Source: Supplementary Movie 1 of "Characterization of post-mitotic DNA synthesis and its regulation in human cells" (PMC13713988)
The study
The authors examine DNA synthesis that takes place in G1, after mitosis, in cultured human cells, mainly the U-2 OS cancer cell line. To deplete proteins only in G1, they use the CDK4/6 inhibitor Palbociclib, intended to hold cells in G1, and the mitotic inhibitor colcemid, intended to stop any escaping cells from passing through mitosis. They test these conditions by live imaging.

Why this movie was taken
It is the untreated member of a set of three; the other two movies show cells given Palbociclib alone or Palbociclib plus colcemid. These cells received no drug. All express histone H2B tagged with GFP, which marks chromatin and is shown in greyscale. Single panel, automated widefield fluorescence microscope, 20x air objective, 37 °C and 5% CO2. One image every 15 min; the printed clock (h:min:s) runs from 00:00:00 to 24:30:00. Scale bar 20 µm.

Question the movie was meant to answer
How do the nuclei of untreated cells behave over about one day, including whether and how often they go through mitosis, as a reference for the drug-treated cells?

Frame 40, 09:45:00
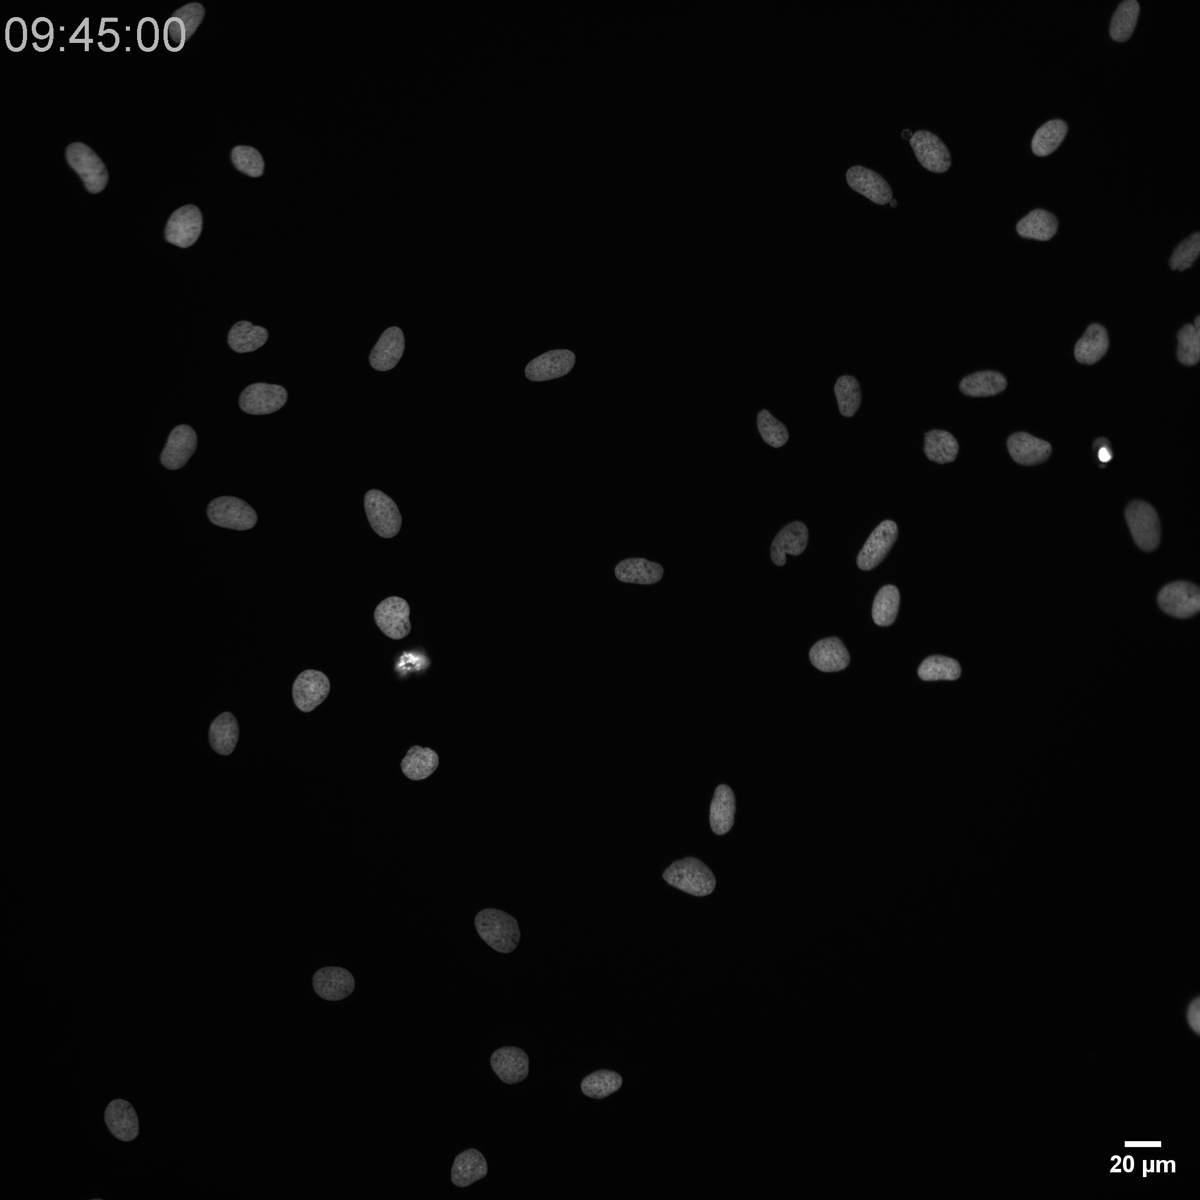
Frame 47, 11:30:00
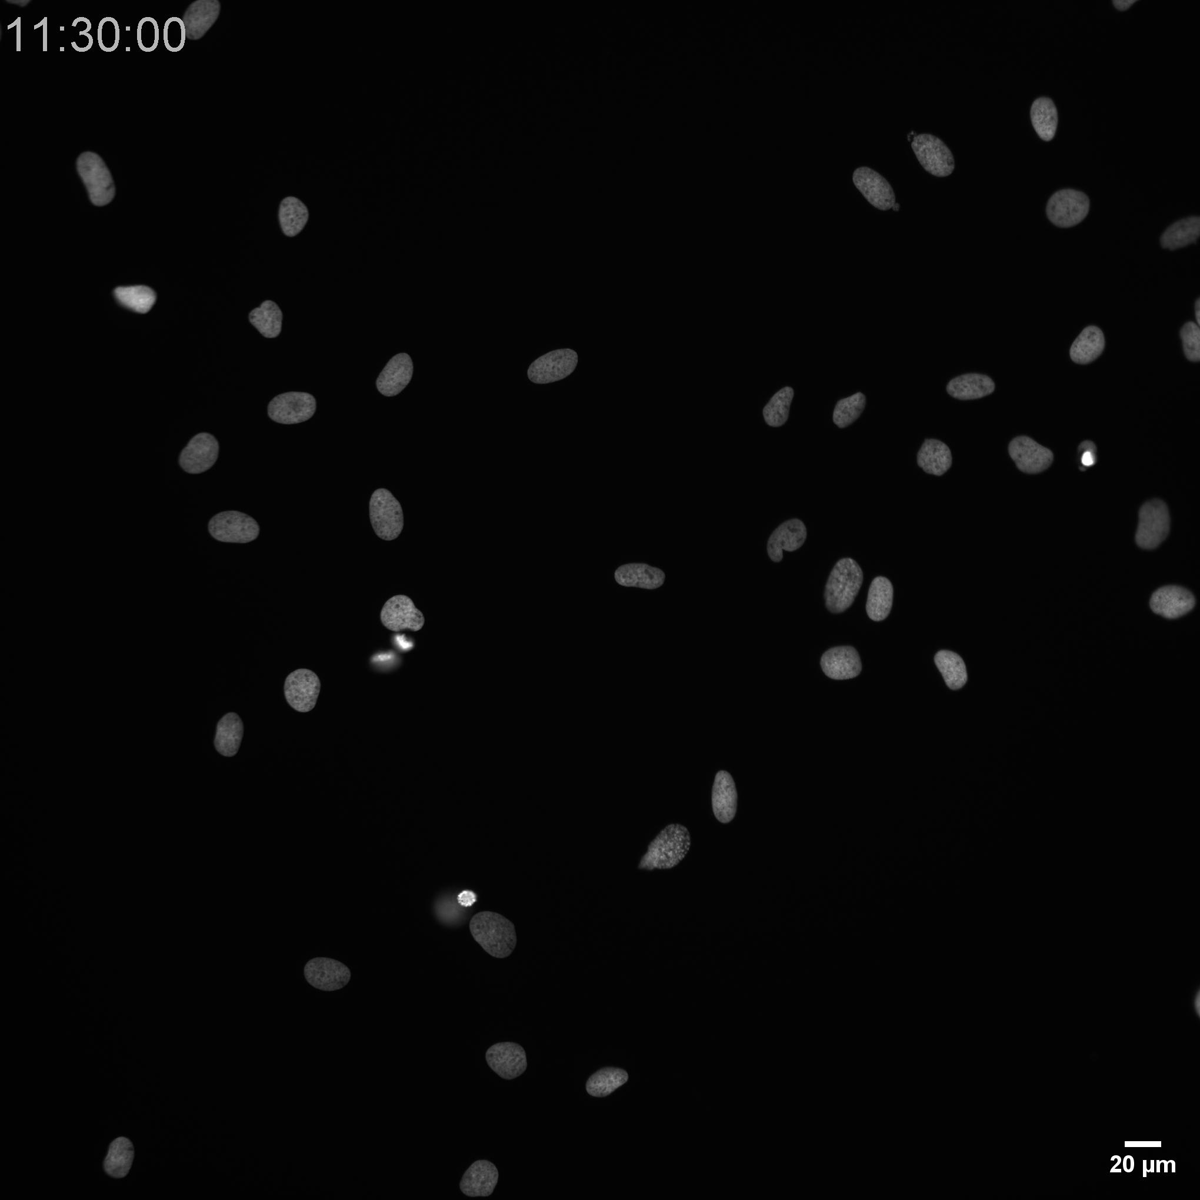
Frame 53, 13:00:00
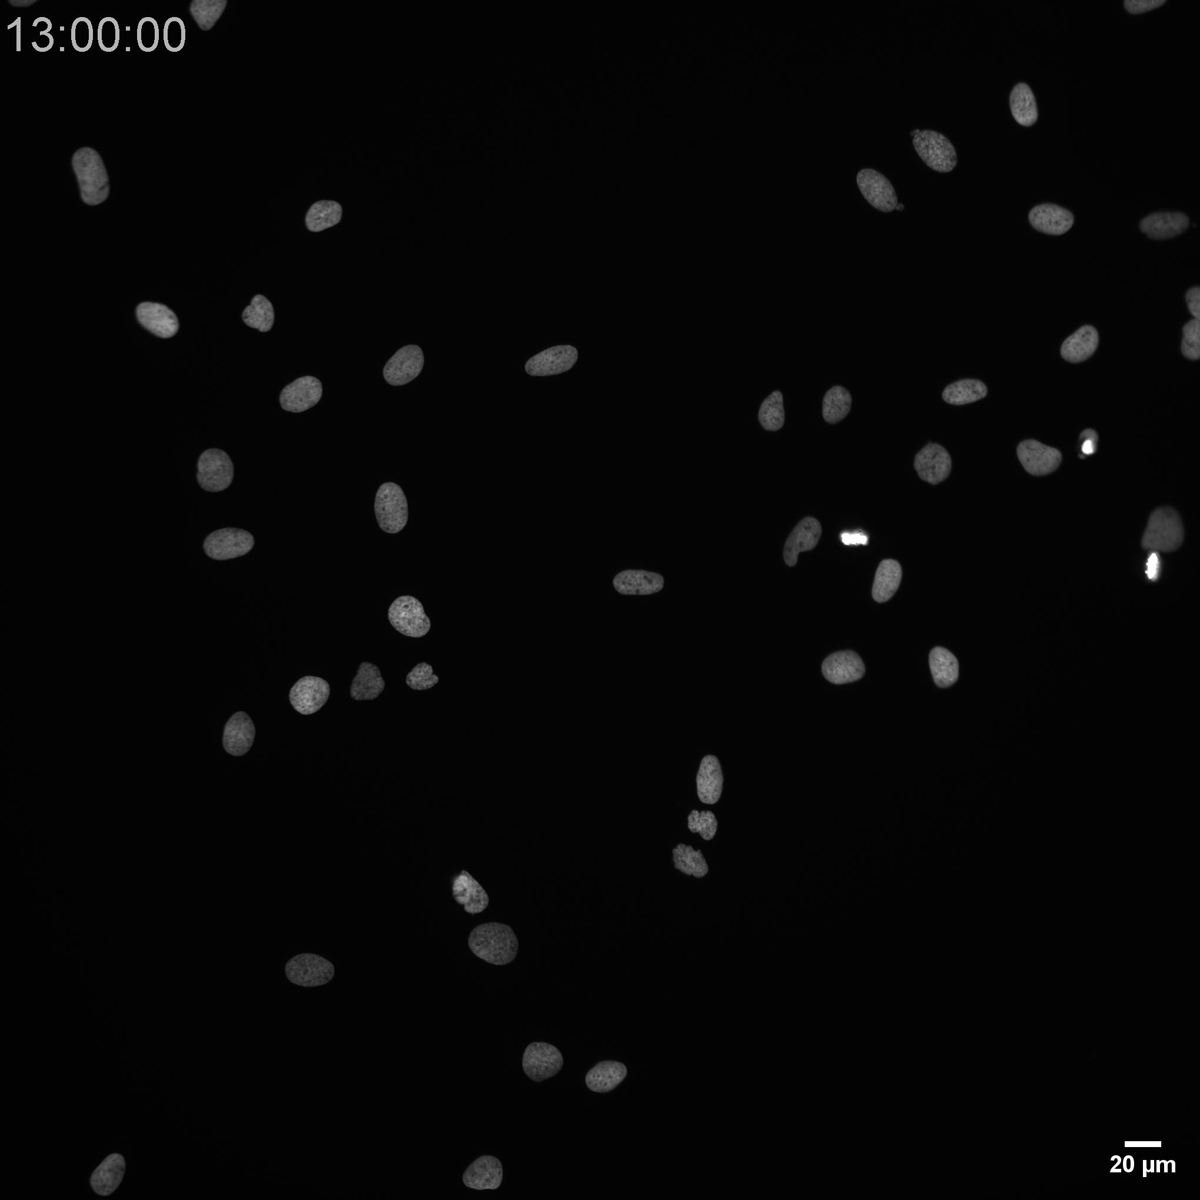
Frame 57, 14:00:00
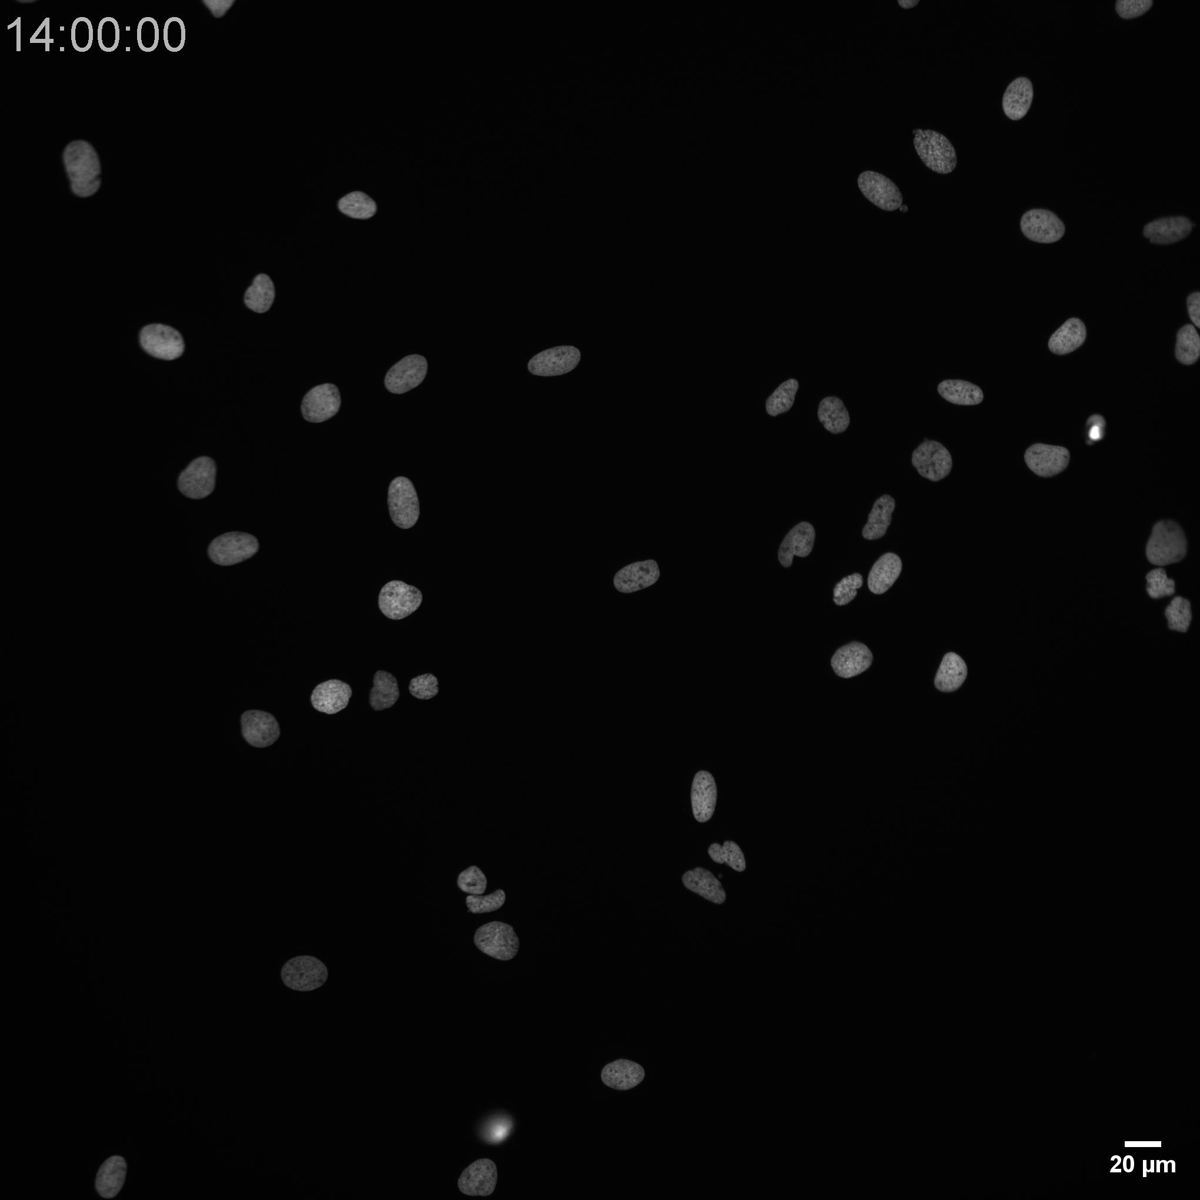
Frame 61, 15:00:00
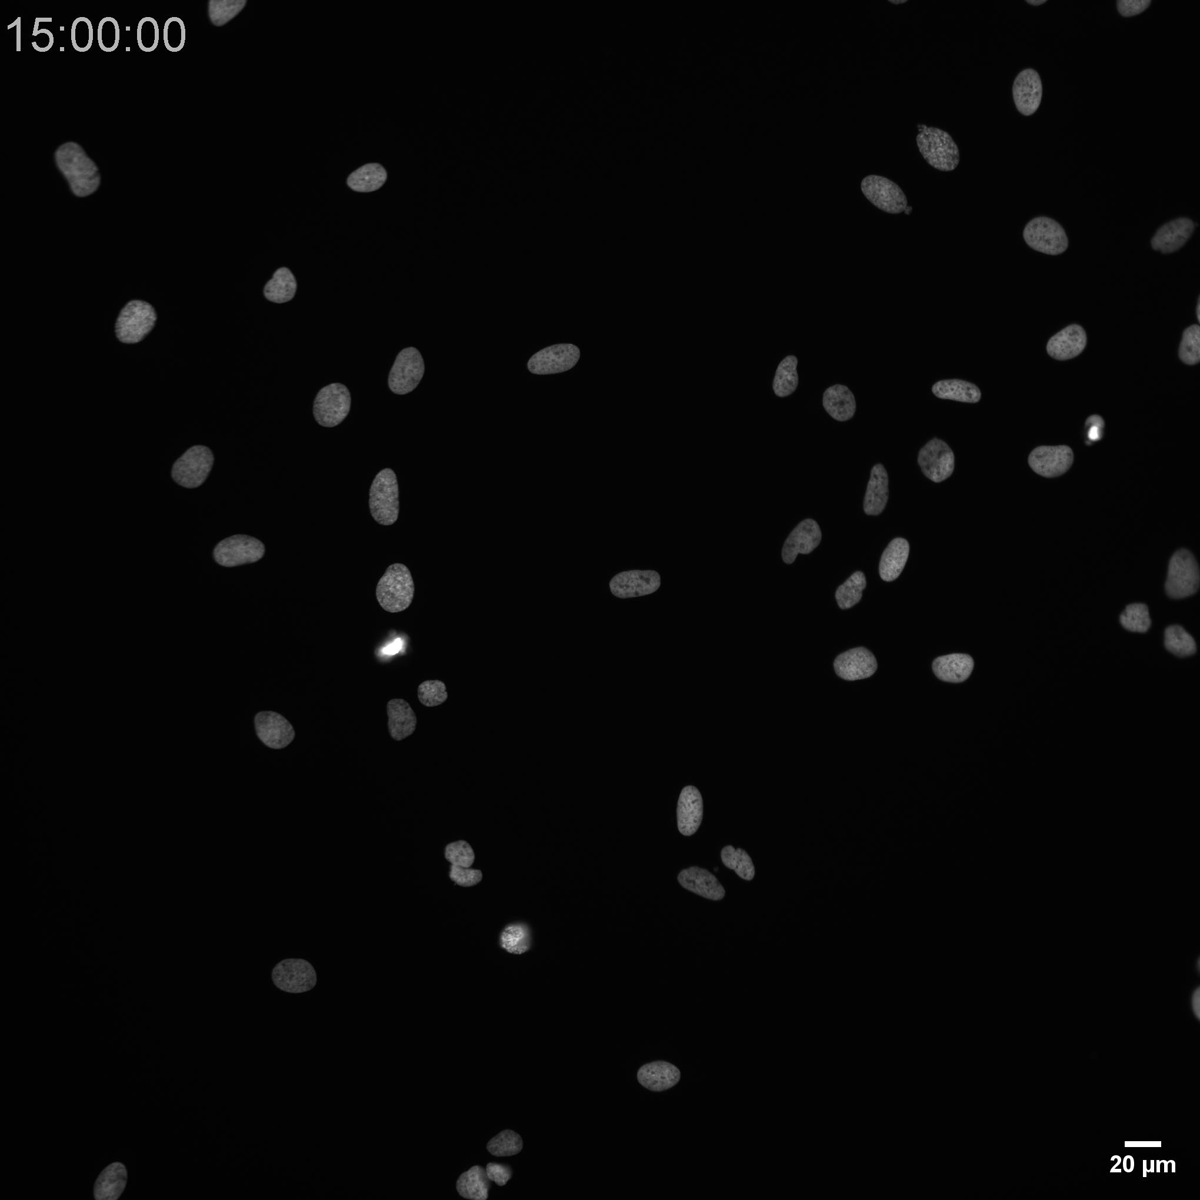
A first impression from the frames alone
Cells entering mitosis jump tens of micrometres, often ending beside a neighbour. The notes record chromatin shifts of about 29-55 µm within 15-30 min at rounding in several cells, far more than most interphase steps. Compared across events, most jumps end next to an existing nucleus: the fourth cell under the nucleus above it (09:45), the fifth beside the one below it (10:15), the lower cell beside the bottom-edge nucleus (13:45), the left-of-centre cell under its neighbour (15:00), the upper-left cell beside an elongated nucleus (15:15), another beneath an upper-left pair (15:45) and one right of centre (21:15). Rounding cells lose focal adhesions but can keep cell-cell contacts and retraction fibres. The guess is that spread cells collapse toward their most persistent attachment, perhaps a neighbour contact. The lower-left cell that rounds near 16:00 does not clearly fit.

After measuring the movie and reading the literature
Cells leap sideways as they enter mitosis
In 20 of 24 untreated human cancer cells, the chromosomes jumped more than 10 µm (15 of them more than 20 µm) within 15-30 minutes of rounding up to divide, and the landing points lie somewhat closer to another cell's nucleus than random directions would give, though often not the nucleus that was nearest before.

The test that would decide the cause, comparing where chromatin lands with the centre of the cell's previous footprint, cannot be run: only chromatin is visible. The proposed angle test came out against the first reader's own seven examples: mean cosine to the nearest neighbour is -0.06, and M5 and M14 leap almost directly away from it.

The jumps themselves are solid. Adherent cells let go of the substrate and become spheres as they enter mitosis. In untreated U-2 OS cells, 20 of 24 curated entries move more than 10 µm into the first rounded frame and 15 move more than 20 µm; the median is 23 µm and four cells barely move. Among 4351 interphase steps the 99th percentile is 10.4 µm, neighbours stay still, and the field shifts only between frames 1 and 2. Under Palbociclib, 8 of 10 entries jump more than 20 µm; with colcemid added, one of two exceeds 10 µm.

Landing beside a neighbour is a weaker result. Real jumps end closer to some pre-existing nucleus than the same jump rotated at random (mean percentile 0.285, p=0.0005, n=20), also among the 14 the reader did not list (p=0.0008), whereas 208 interphase displacements show no bias. Palbociclib cells repeat it (0.288, p=0.019, n=8), falling to p=0.06 without one hand-placed cell. Against it: only 12 of 20 beat the exactly reversed jump, 9 of 17 without newborn-daughter neighbours; both colcemid entries land at high percentiles; and in each movie several events share one cluster.

My preferred explanation is inferred: the cell retracts unevenly and its off-centre chromatin is carried elsewhere within the old footprint. Some jumps reverse the nucleus's recent travel, but on average only slightly, and nuclear elongation does not predict direction. A footprint running between nuclei could itself produce the landing bias. Anchoring to a neighbour has a published ingredient, since mitotic cells strengthen adhesion to adjacent cells. Yet one cell with no nucleus within 100 µm still moved 19 µm in 30 min, so a nearby neighbour is not required in every case.

The source paper uses the movies only to count M/G1 transitions; Supplementary Fig. 4c, d, its legend, the peer review file and the reporting summary show no displacement. Directional edge retraction and retraction-fibre memory are known. What I did not find in print, in a title-and-abstract search, is the size and frequency of the leap and its landing bias. I rate it a quantified new case of mitotic retraction, with neighbour preference a repeatable but unexplained lead.

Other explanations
1. Neighbour-contact anchoring (the reader's guess), about 25-30% as a real contributor. For: end-point bias in 20 untreated jumps (p=0.0005), in the 14 not chosen by the reader (p=0.0008), again in 8 Palbociclib jumps (p=0.019), not in 208 interphase displacements; in the Palbociclib movie two rounding cells land against the same nucleus and a third moves toward that group; mitotic cells can strengthen cell-cell adhesion. Against: the reader's seven are not aimed at the nearest neighbour; M5 and M14 leap almost directly away from it; 9 of 17 in the reversed test without newborn neighbours; both colcemid entries fail; M24 jumps 19 µm (over 30 min) with no nucleus within 100 µm.
2. Geometry: a footprint running between nuclei in a chain or on a cluster's rim would bring chromatin nearer to some nucleus with no attraction. Fits all the data and is not excluded; my null treats all directions as available, which a real footprint would not. It is part of the best explanation.
3. Drift, stage jump or tracking error: excluded as the cause of the jumps in general (neighbours still, no late field shift, checked by eye). Palbociclib cell B (69 µm) is hand-placed on an overlapping blur and its link is less certain.
4. Chance or clustered events: true of the nearest-neighbour direction in the reader's list; about 10-15% for the end-point bias, since it recurs in a second movie but rests partly on one cluster in each.
5. Microtubule pulling: not tested; with colcemid one cell moved 30 µm and one 11 µm in total (n=2).

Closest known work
Nearest opened: PMC10104879 (passages). Mitotic cells weaken matrix adhesion strengthening and strengthen adhesion to adjacent cells, by single-cell force spectroscopy, mainly HeLa. Same: ingredient for neighbour anchoring. Differs: the passages read report no displacement of rounding cells in culture.
PMC4910015 (passages): edge-retraction velocity by angle during rounding, linked to spindle orientation. Same: directional retraction at rounding. Differs: outcome is spindle angle, not body displacement or neighbours.
PMC7614879 (passages): retraction fibres as memory of the mother footprint; displacement measured during exit and respreading. Differs: not entry, not neighbours.
Abstract only: PMC9106588 (focal adhesion disassembly at entry), PMC5216124 (E-cadherin/LGN orients division), PMC10165398 (rounding on detachment).
Left as new: the size and frequency of the chromatin jump (20 of 24; 8 of 10) and a modest landing bias toward nuclei. Ten title-and-abstract searches of open papers found neither; that is a limited search.

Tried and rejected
Cell bodies at gain 25: none visible. First interphase control capped at 30 px, truncating large steps; replaced by 110 px cap. Nuclear long axis: no relation. Local density gradient: mean cos 0.22, p=0.06; forward persistence: none, -0.17. First Palbociclib sample of 4 entries (neighbour bias not established) replaced by the fuller census of 10, which includes them. M3 and other cut-off edge cells excluded in Movie 1. Most bright candidates in the colcemid movie were already-round or floating bodies or bright interphase nuclei; only 2 clear entries kept, not a census. A check returned nothing. Daughter re-spreading toward the start was not measured.

